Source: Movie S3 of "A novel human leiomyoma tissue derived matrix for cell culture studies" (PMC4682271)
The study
The authors prepare Myogel, a gelatinous protein extract of human benign uterine leiomyoma, and compare it with mouse tumour-derived Matrigel in human cell culture assays.

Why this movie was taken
It is one of three movies of human tongue carcinoma HSC-3 cells in 3D hanging drops, in collagen, Myogel-collagen or Matrigel-collagen. This one is Matrigel-collagen (rat tail type I collagen and Matrigel, 1.5 mg/ml each). Mimosine was added to synchronise the cell cycle. The caption says cells are tracked by nuclear stain; this is probably the fluorescent histone H2B label (the text describes H2B-mCherry with cytoplasmic GFP, but also writes "H2B-GFP"). Left: greyscale fluorescence. Right: apparently the computer segmentation of the same field, with colours marking separate objects (not explained in the text). Images were taken every 15 min for 20 h, 40x objective, as 19.8 µm z-stacks; the file has 97 frames, so exact timing is unsure. No clock or scale bar.

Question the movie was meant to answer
How do individual HSC-3 cells behave and move over time in a 3D Matrigel-collagen matrix?

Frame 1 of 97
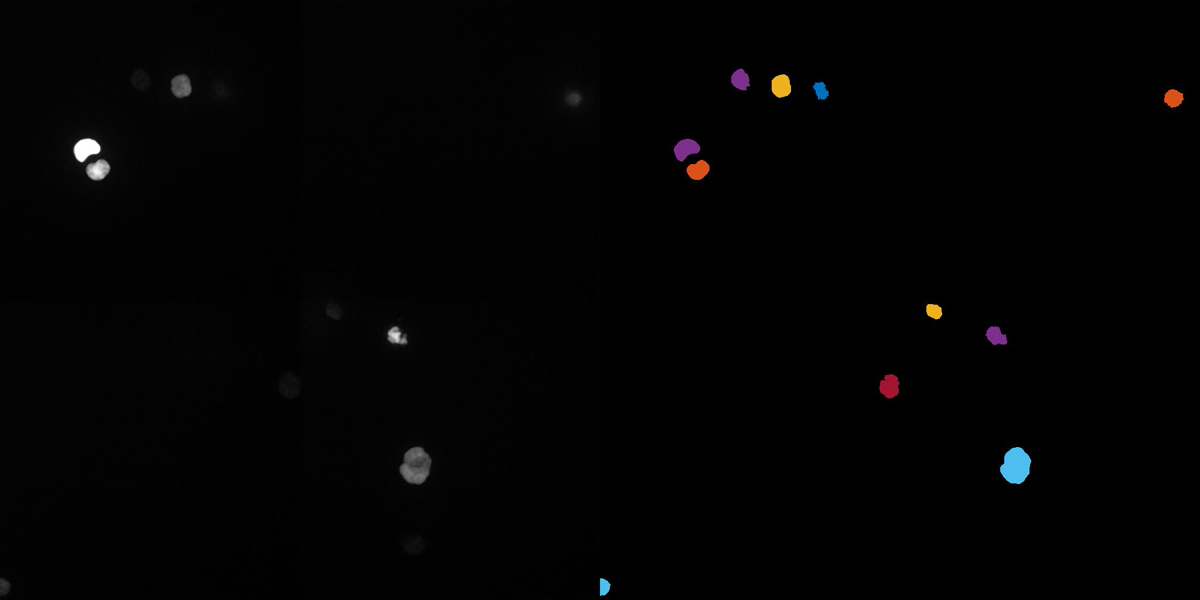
HSC-3 cells, an aggressive human tongue squamous carcinoma line, sit here in a gel of collagen I fibres mixed with Matrigel, which supplies basement-membrane components such as laminin and collagen IV. In other 3D work, carcinoma cells grip such matrices through integrins, pull with actomyosin, and squeeze through or digest the pores, with the stiff nucleus often limiting passage. Only chromatin is visible here, probably through labelled histone H2B, so nuclear position stands in for cell movement, while protrusions and fibres go unseen. Mimosine reversibly holds cells near the G1/S boundary, and U2OS cells released from it enter S phase together (PMC10521077). Divisions here may therefore come in waves, if the drug has been washed out.

The cells start sparse and mostly solitary: about a dozen nuclei are scattered with wide gaps, so most probably meet matrix rather than neighbours. One pair lies in contact, a very bright, indented nucleus against a rounder one; they could be sisters or chance neighbours. A large, lobed nucleus may be polyploid, or two nuclei overlapping in depth, which the segmentation treats as one object. A small, bright, lumpy nucleus suggests condensed chromatin, perhaps from a dying or mitotic cell. Faint nuclei may carry less label or lie out of focus. Motility cannot be judged yet.

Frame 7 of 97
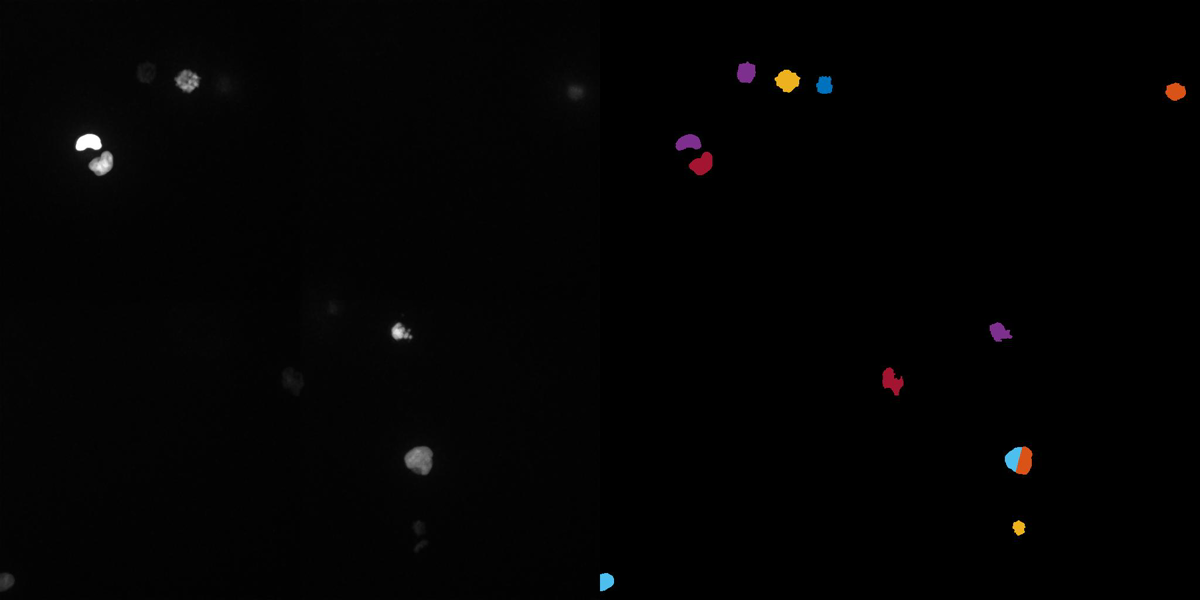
Three HSC-3 cells enter mitosis within about three frames of each other, the near-synchrony expected if a mimosine block has been released, though chance is not excluded in so few cells. The faint nucleus below the large lobed one condenses abruptly at frame 4, its peak signal doubling while its total rises far less. It forms a bar, a metaphase plate seen edge-on, by frame 6, and two separated rods at frame 7, which is anaphase. Far from it, two neighbouring nuclei, one bright and one faint, turn from smooth to coarse and spiky at frames 6 and 7, fitting prometaphase.

The bright pair turns in place: its brighter nucleus passes clockwise right round its partner in about six frames. Mammary acini also rotate in 3D culture (reviewed in PMC4686989), so these two are probably adherent cells turning as a unit, driven by actomyosin and matrix traction. The large lobed "nucleus" separates into two crescents and closes up again, so it is two nuclei, in two cells or one.

The small lumpy nucleus stays compact without dividing, which favours a dying cell. Most nuclei share one small displacement, suggesting gel or stage drift rather than migration.

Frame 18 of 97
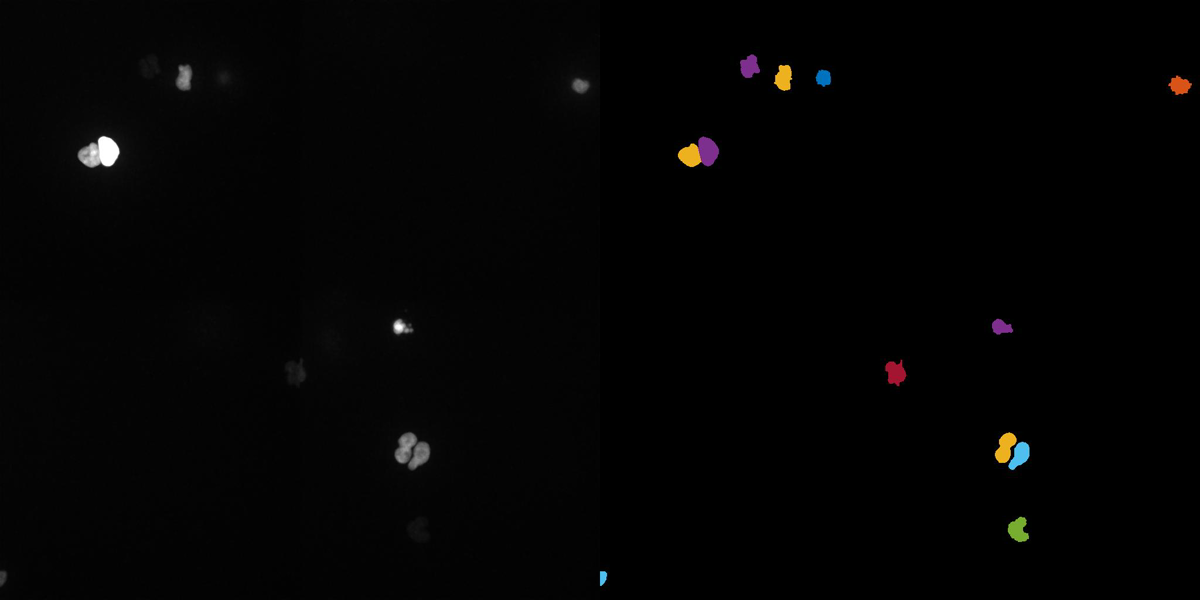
The HSC-3 cells that entered mitosis now show paired nuclei. The lowest cell's two rods become two soft, rounded nuclei side by side by frame 8. They stay in contact, and the slit between them reappears on changing axes, so the daughters are already turning as a pair. The faint upper cell shows two bodies at frame 9, one of them dimmer, and two slim parallel nuclei by frames 12 and 15, which fits anaphase followed by daughters re-forming.

Its bright neighbour leaves mitosis less tidily. Its coarse chromatin smooths by frame 9 into lobed, irregular shapes, briefly two bodies at frame 10, with a tiny fragment nearby at frame 14. Division toward the viewer would give two overlapping daughters; failed segregation, leaving one misshapen nucleus, would look similar, and no clean anaphase was caught.

The bright doublet stays put while its brighter nucleus keeps circling, first clockwise for nearly two apparent turns. By frames 16 to 18 it passes left, lower left and right, the opposite sense. That may be a reversal, though steps this large make direction uncertain. The second pair also changes its axis, and one member looks double-lobed. The lumpy nucleus remains inert.

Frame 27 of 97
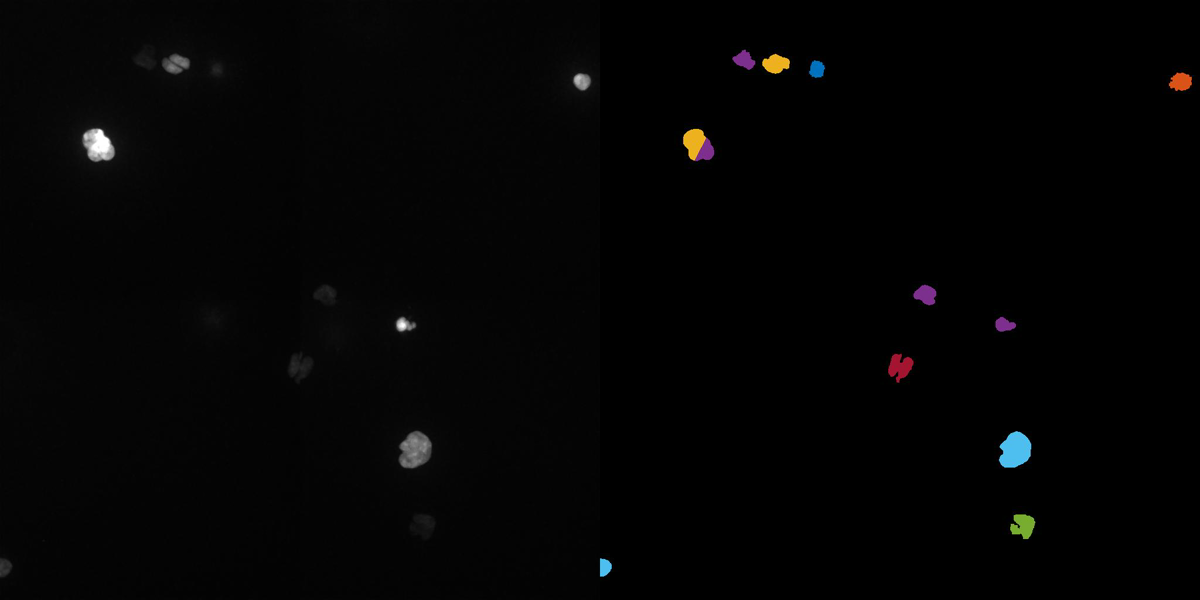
The HSC-3 daughter pairs formed at the start keep turning in place, as the older doublets do. In the lowest pair two parallel nuclei show at frames 19, 20 and 25 and merge into one rounded patch in between, as expected when a pair tips from side view to end-on. The formerly granular upper nucleus does the same: two bodies lie apart at frame 19 and parallel at frames 25 and 27. It is therefore probably two nuclei, though of irregular outline. The nearest central nucleus also keeps alternating between a rounded patch and two unequal, parallel bodies.

The bright doublet keeps its place while its brighter nucleus steps counterclockwise, nearly two apparent turns in eight frames, though aliasing could hide reversals. The two nuclei overlap at frame 27, so the axis has probably tilted. The second pair opens several times on a slowly shifting axis and closes again; the segmentation now merges its nuclei.

A faint nucleus appears above the central one from frame 24, probably the same cell seen near there at the start, now back within the imaged depth. The nucleus near the opposite field edge sharpens and brightens over the same frames, so the depth being imaged, or the gel, is probably shifting.

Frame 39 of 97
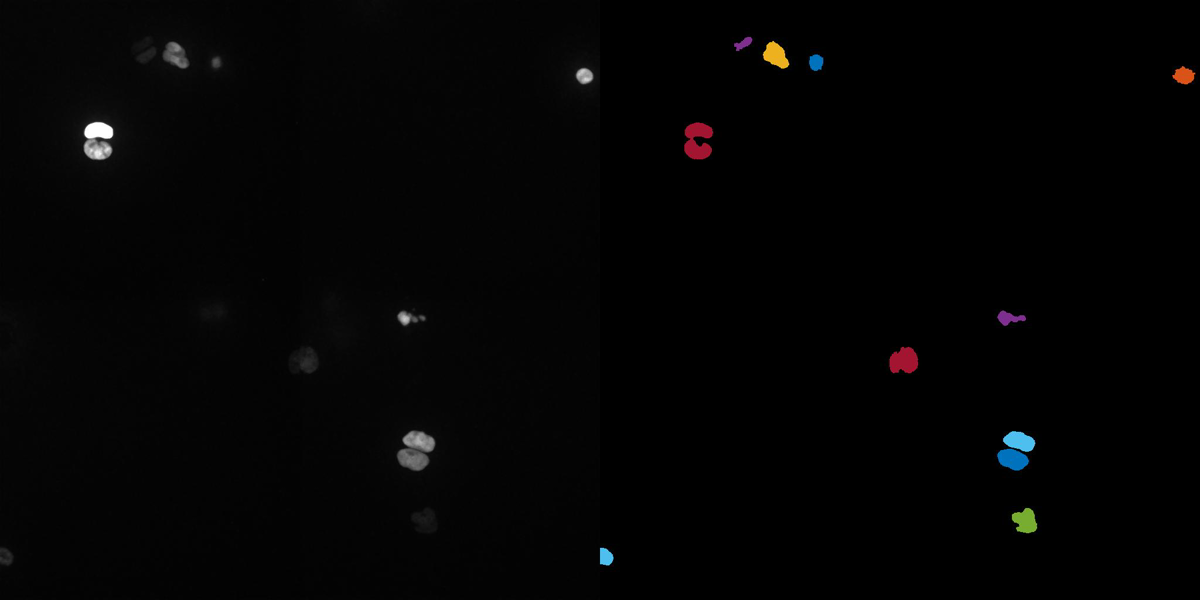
Another HSC-3 cell, cut by the field edge below, appears to enter mitosis: its chromatin turns bright and jagged at frame 35, its peak nearly doubling, stays compact for about three frames, then is dim and ring-like at frame 39. Half the cell is out of view, so the outcome is not yet clear.

The two doublets keep turning. In the bright pair the nuclei overlap, then separate as flattened, facing crescents, with the brighter one passing from below its partner, by its right side, to above between frames 37 and 39. This fits about a quarter turn per frame. The flat, facing sides fit nuclei held either side of a cell-cell contact, although no membrane is visible. The second pair opens and closes on a new axis as two bean-shaped nuclei, which weakens the idea of a third. The lowest and central nuclei also keep resolving into paired bodies, so they are turning pairs too.

The small lumpy nucleus's chromatin beads, until now held against its side, spread into a short trail between frames 33 and 34, supporting death with nuclear fragmentation, probably apoptosis. The faint nucleus that reappeared earlier fades and returns every few frames, as if swinging through the edge of the imaged depth.

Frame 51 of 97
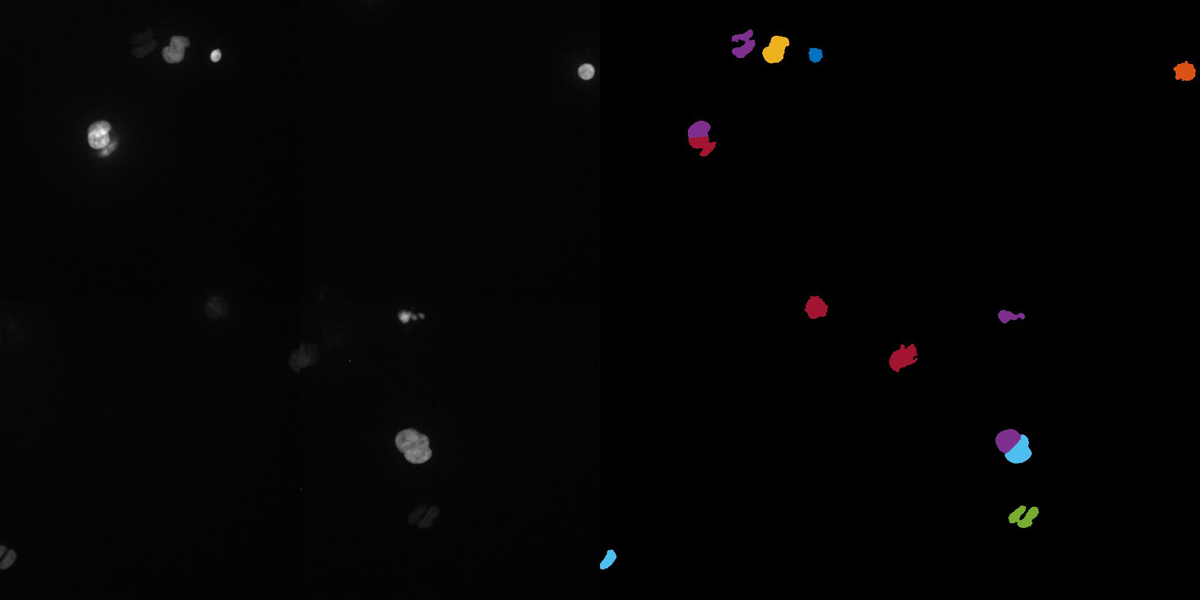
Turning in place is widespread among these HSC-3 cells, and most faint "solitary" nuclei are now plainly pairs. The lowest pair, daughters of the division at the start, splits into two slim parallel bodies whose slit keeps changing axis, and the faint upper daughters and their bright lobed neighbours do the same. At the field edge, the cell that condensed about a dozen frames ago shows two parallel nuclei by frames 47 to 51, so it probably divided. Several of these pairs are therefore probably sisters that stay attached and start turning soon after division. The central pair may share that origin, unseen, or be binucleate.

The bright doublet's dominant nucleus goes left, below, right and above its partner at frames 40 to 43, a steady quarter turn per frame, or about one turn per hour at 15-minute intervals. Its glare drops twice and recovers once, suggesting tumbling through depth. The second pair opens and closes, then partly reopens diagonally.

The compact nucleus near the upper cells sharpens as it brightens, and a blurred, two-lobed nucleus emerges in the formerly empty region left of the central pair. Both fit a shift in depth rather than condensation or arrival by migration. No nucleus clearly migrates away.

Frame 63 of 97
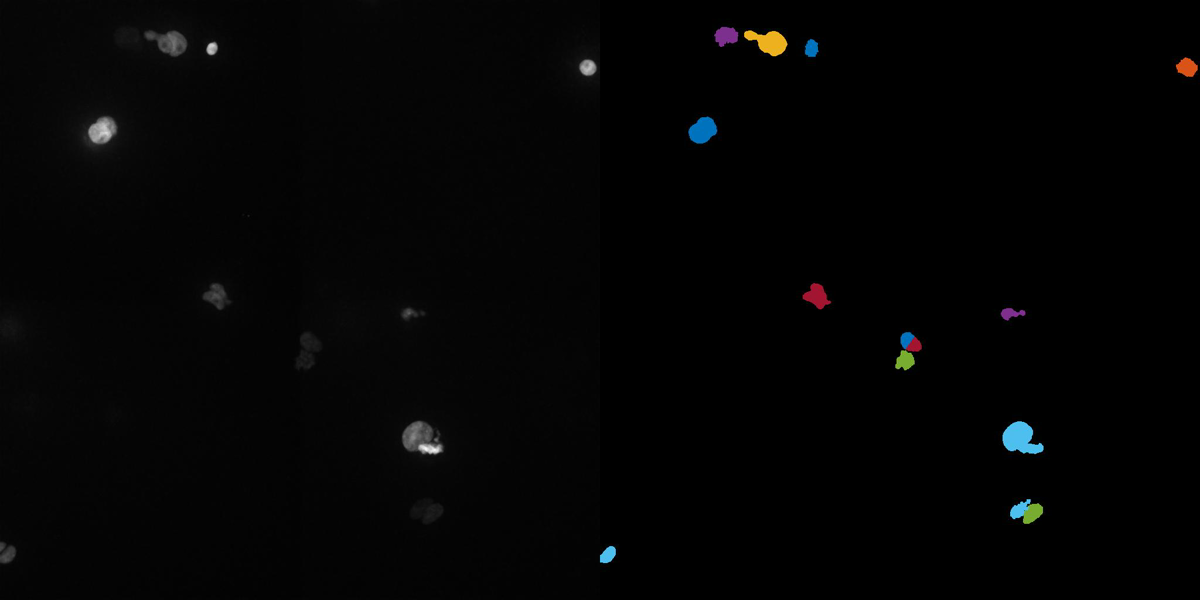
One HSC-3 cell of the second doublet enters mitosis while still joined to its partner. Its chromatin is coarse and blotchy at frame 61, as in prophase, and by frames 62 and 63 has collapsed into a bright bar with small clumps alongside, a forming metaphase plate with some chromosomes still unaligned. The partner keeps a smooth, round interphase nucleus. Nuclei sharing one cytoplasm usually enter mitosis close together, so this lag favours two cells over one binucleate cell, though a short lag is weak evidence. Mitoses were also seen at the start, so this shows that the cells are still cycling.

Rotation continues elsewhere. In the faint central pair, one nucleus moves from above its partner to its lower left, then below, about half an orbit, and its chromatin turns coarse and clumpy by frame 62, through condensation or damage. The bright doublet alternates between overlap and facing crescents, its glare dimming about every six frames, a regular tumbling of some 1.5 h at 15-minute intervals. A narrow extension draws out from the grooved upper nuclei at frame 63, toward the faint pair beside them. The isolated nucleus left of the central pair is now in focus and is itself a turning pair.

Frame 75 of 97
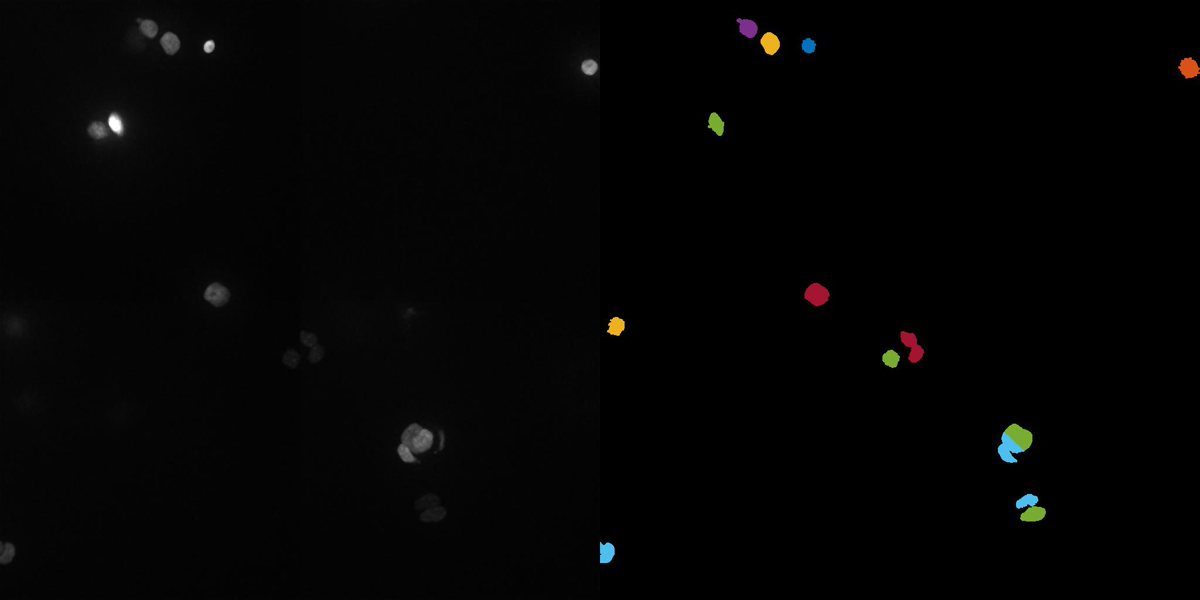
Both HSC-3 cells of the second doublet divide, one shortly after the other. The partner's chromatin condenses at frame 64, with stray clumps around it, and shows as a bright bar at frames 66 and 68, a plate turning with the pair. The first cell's bar meanwhile tilts and dims. From frames 70 to 73 two slim crescents take opposite sides of the group, plausibly its daughters, and the central body smooths and resolves into two overlapping nuclei by frames 74 and 75. That makes about four nuclei. Tiny specks remain beside the crescents, perhaps mis-segregated chromatin.

The faint central pair becomes a trio by division: its smoother nucleus brightens at frames 65 to 67, splits into two bright parallel bars at frame 68, and shows two rounded daughters by frame 69. Its coarse partner does not divide.

Between frames 69 and 71 one of the bright upper nuclei shifts just over a nuclear diameter from its mate and overlaps the faint pair, then swings around it. This is short-range movement from one partner toward neighbouring cells. The bright doublet keeps tumbling, and the lowest pair keeps reorienting. The dying cell's fragments dim without dispersing, through loss of focus or breakdown. Cells multiply and rotate, but none clearly invades.

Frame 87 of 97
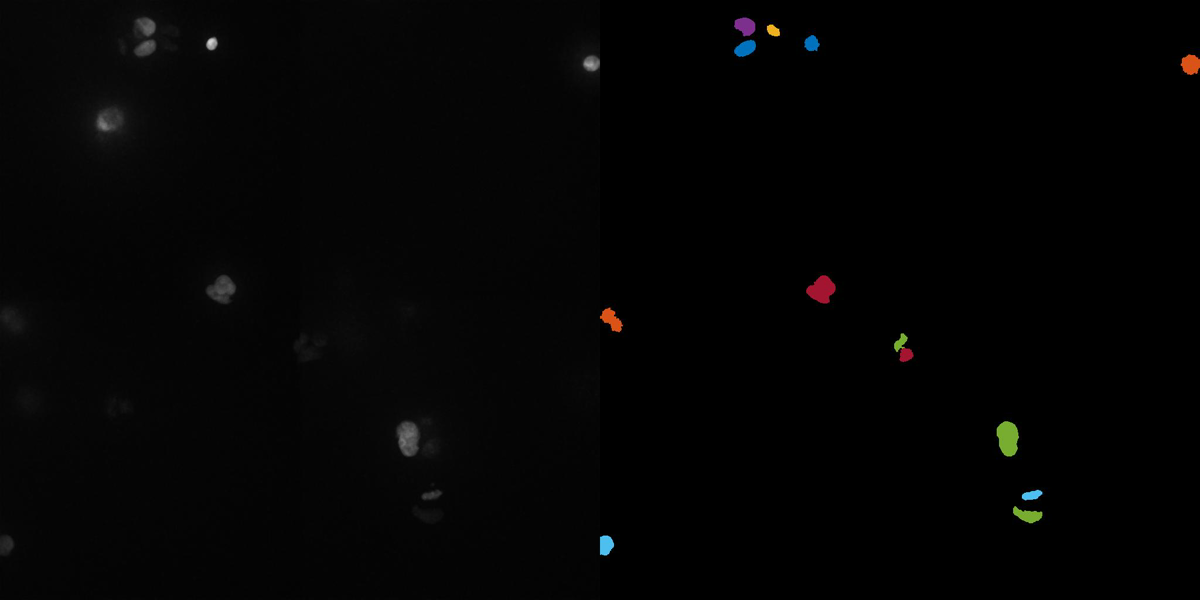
A second round of HSC-3 divisions begins. In the lowest pair, one nucleus is coarse at frame 82, forms a metaphase bar at 84 and splits into two rods at 85. Its sister, a spiky rosette at frames 84 and 85, has formed its own plate by 87. The three bodies are thus one dividing cell's daughters plus its still-mitotic sister. These two arose from the division at frame 7, so one full cycle took about 78 frames, some 16 to 20 h depending on the true interval. The faint upper pair probably divides too: thin bars show at frames 82 to 84 beside a ring of chromatin, and at least three small faint bodies surround the bright nuclei by frame 87.

The second doublet's group opens clearly into four nuclei, the product of its two divisions, then overlaps into one elongated body as it tips. Among the upper cells, the bright nucleus that had stayed behind moves in at frames 85 and 86, so the two neighbouring pairs merge into one turning cluster. The isolated pair becomes three-lobed.

The bright doublet's glare collapses into two thin bars, then a dimmer round patch. Anaphase is possible, but its peak signal falls where dividing nuclei brightened, which better fits tumbling out of focus.

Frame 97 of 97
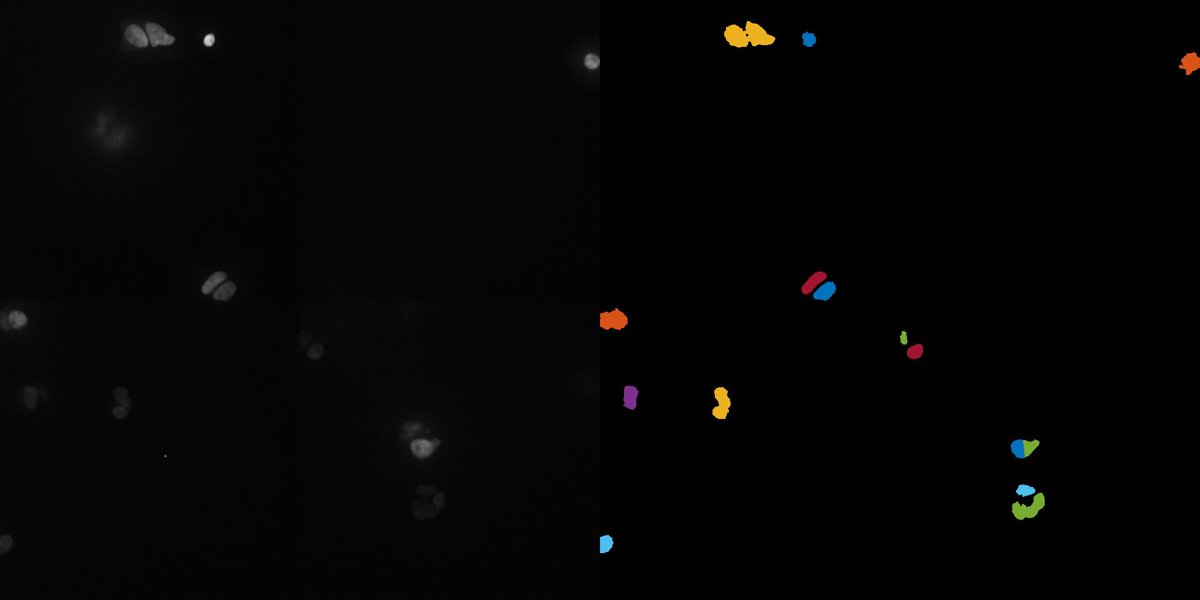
The HSC-3 clusters end the movie dividing and turning in place. In the lowest group the sister cell's plate turns until frame 90 and splits at frame 91 into two bright rods on either side of the group, about six frames after its sister's anaphase. Four interphase-like nuclei lie together by frame 95, so the lobes around a dark gap in the last frame are these four; the gap is probably cytoplasm between newly divided cells and no evidence of a lumen.

The upper group swings from stacked to side by side within about three frames, roughly a quarter turn, and then largely holds. The second doublet's group also reorients, from two nuclei abreast to a bright one below fainter ones. The compact bright nucleus nearby stays put, so stage movement cannot explain this; actomyosin pulling on matrix and neighbours probably does. The central isolated cluster closes, notches and reopens as two parallel ovals.

The bright doublet's glare returns at frame 88 and then fades to a broad blur, while blurred nuclei at the near field edge sharpen. The imaged depth has therefore probably shifted, and neither change shows migration.

Cohesion probably outweighs escape here, although slower invasion or protrusions would be missed.

